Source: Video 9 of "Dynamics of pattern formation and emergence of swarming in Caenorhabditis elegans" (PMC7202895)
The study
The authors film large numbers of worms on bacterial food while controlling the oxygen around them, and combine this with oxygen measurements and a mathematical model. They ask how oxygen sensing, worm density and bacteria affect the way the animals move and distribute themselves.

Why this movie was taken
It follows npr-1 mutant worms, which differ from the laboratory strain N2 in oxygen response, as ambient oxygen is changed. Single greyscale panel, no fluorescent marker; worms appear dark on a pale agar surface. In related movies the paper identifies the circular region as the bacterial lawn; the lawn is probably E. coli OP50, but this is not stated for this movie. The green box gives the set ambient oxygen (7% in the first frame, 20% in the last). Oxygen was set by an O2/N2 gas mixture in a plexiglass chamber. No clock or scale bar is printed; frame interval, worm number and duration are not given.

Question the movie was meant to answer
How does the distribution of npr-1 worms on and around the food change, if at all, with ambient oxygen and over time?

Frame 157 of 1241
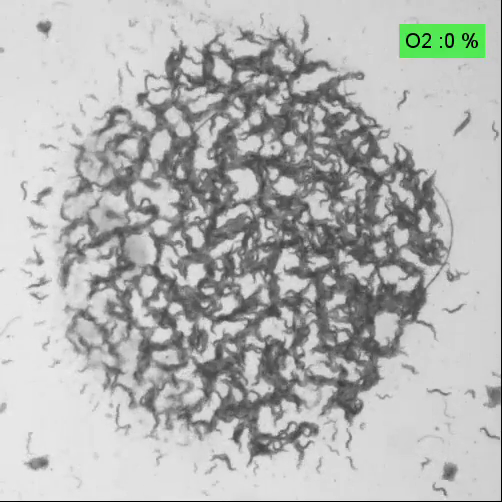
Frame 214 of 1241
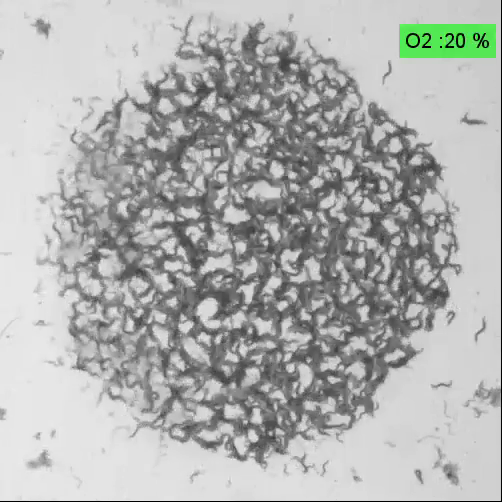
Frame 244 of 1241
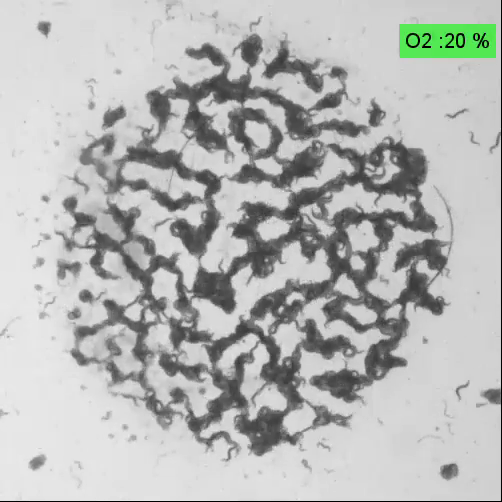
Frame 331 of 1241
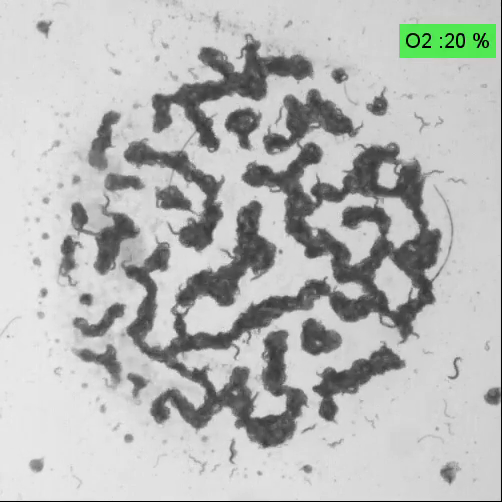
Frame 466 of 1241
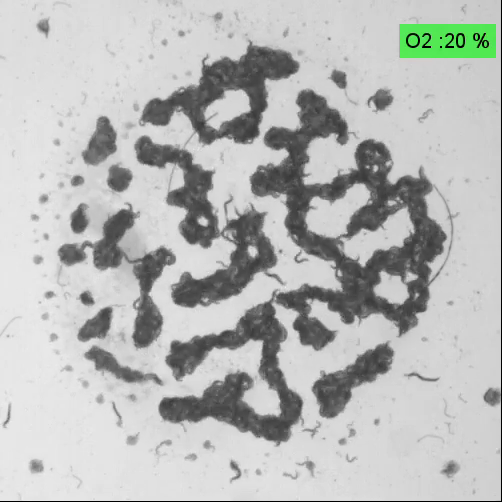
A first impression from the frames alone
Two fast-moving meshes differ in whether the lawn edge confines them. Seen: at 0% the worms form a dense mesh but the crowd keeps a fairly sharp, round outline with few extra worms on the agar. In the late 20% mesh, worms spill widely past the same border. The notes found fast movement in both states. Inference: speed and edge retention are separable. Hypoxia raises speed but leaves turning back at the food edge intact, whereas the late state loses edge retention, as expected if food is depleted. The short 0% exposures could also simply allow too little time to leave.

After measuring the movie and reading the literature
Worms stay on food in brief oxygen loss
In this movie the crowd of worms stays almost entirely on its food patch during two short periods without oxygen, but spreads well past the same border at the end, when the food is probably eaten; whether the worms actively turn back at the edge, or the exposures were just too short for leaving, was not tested.

The tests that would decide the interpretation are missing. Turning per border encounter and equal speed could not be measured because worms cannot be followed between decoded frames. Bacteria are not visible, and no movie holds npr-1 at very low oxygen for long on fresh food. The nearest longer hold, an N2 crowd in Video 7, went against lasting retention: 3% to 29% outside its earlier outline over about six minutes at 1% (1 of 1), though the strain differs and the food edge is unseen.

The first reader's contrast itself is real. Worm area beyond one fixed border stays at 1.5-2.5% in 2 of 2 pulses at 0% and reaches 16% in the single late dispersal; the outside-to-inside density ratio is 0.02-0.05 against about 0.34. Three thresholds agree. But the hypoxic edge frays: the nearest 25 px fills during both pulses, is fullest just after oxygen returns, then partly empties.

The late half is ordinary. The authors attribute this movie's coarsening to bacterial depletion and say a swarm dissociates after finishing a lawn. In another npr-1 movie labelled bacteria fade and the swarm breaks up. Depletion here remains inferred.

The hypoxic half repeats only in part. In Video 6, 3 of 3 npr-1 panels keep outside cover near 1% before the label change, yet all drift upward, and 2 of 3 N2 panels rise. In Video 5, one of three npr-1 panels rises. A similar fibre at the rim suggests the main movie and Video 6 may share a lawn. Published N2 worms nearly all leave food by two hours at 1%, and mutants with a defective hypoxic speed response still leave, so separable speed and leaving is already in print. Acute hypoxia also causes transient turning before fast forward movement, which could hold worms in place briefly.

My reading: brief anoxia stirs this npr-1 crowd while food still holds most of it; the later spill is departure from probably eaten food. Short exposure is at least as likely as an active border response.

One lead: outside cover rises three- to five-fold after oxygen returns in 3 of 3 npr-1 panels, then falls; N2 also rises in 3 of 3 but stays high. Main-movie bumps are 1.3- to 1.7-fold on an already growing ring. A timed 20-minute 0% hold on fluorescent food, tracked at full rate, would decide. Several source figures (Fig 3, Fig 3-figsupp 1, Fig 4 supplements) remained unopened.

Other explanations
Too little time at 0% (about 50%, overlapping). For: near ring still growing in both pulses; coarse density patterns stay correlated at about 0.8-0.9 over 30 frames; N2 spread over about 6 min at 1% in Video 7; N2 nearly all leave food by 2 h at 1% (PMC10077061). Against: low npr-1 cover through the labelled 1% period of Video 6, but that clock is unknown too.
Hypoxic turning in place (about 30%, may contribute). For: tightly curved bodies at 0%, straighter late (by eye); acute 1% O2 gives a transient bout of turns and reversals. Against: the bout is followed by rapid forward movement.
Crowding or worm number (about 10%): cover inside is higher at 0% (0.75-0.84) than late (0.53-0.58), which should favour more hypoxic spill, not less.
Loss of oxygen-driven aggregation at 20% rather than loss of food itself (about 25%): inseparable here, since eaten food also removes local low oxygen.
Artefact of threshold, drift or frame edge (under 3%): three thresholds agree; static debris masked.

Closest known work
Nearest opened: PMC10077061. N2 quickly leave OP50 at 1% O2, nearly all by 2 h, reverse on re-meeting food from outside, and leave less strongly at 0.1%. Mutants defective in the hypoxic speed response still leave, so speed and leaving under hypoxia are already separated. Differs: N2, about 100 worms, hours. It points against lasting retention. Left as new: only that a dense npr-1 crowd mostly stays during a short 0% pulse, contrasted with the late spill in the same animals.
PMC9249223 (opened at search words): npr-1 respond normally to 1% O2; acute hypoxia gives transient turns, then sustained fast forward movement. No edge-retention measure in the passages read.
PMC6522220 (abstract opening only): npr-1 aggregation and swarming; cited by the source paper as Ding 2019 for depletion-driven motion.
PMC10752585 (abstract only): food leaving coupled to arousal in individuals.

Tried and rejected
Tracking at the border: not possible, displacement over the three-frame step is untraceable. Coarse-density mixing as a clock: not decisive, late clumps also persist. Automatic outlines in Videos 5/6 absorbed fringe worms; Video 6 was redone with hand-set ellipses on the visible rim, Video 5 was not. A first Video 7 measurement ran out of memory and was rerun. The absolute frame interval of the main movie was not established. My first submission gave the post-hypoxia rise as three- to nine-fold; against the last labelled 1% frames it is three- to five-fold. It also said no rise in Video 5; one of three npr-1 panels does rise.

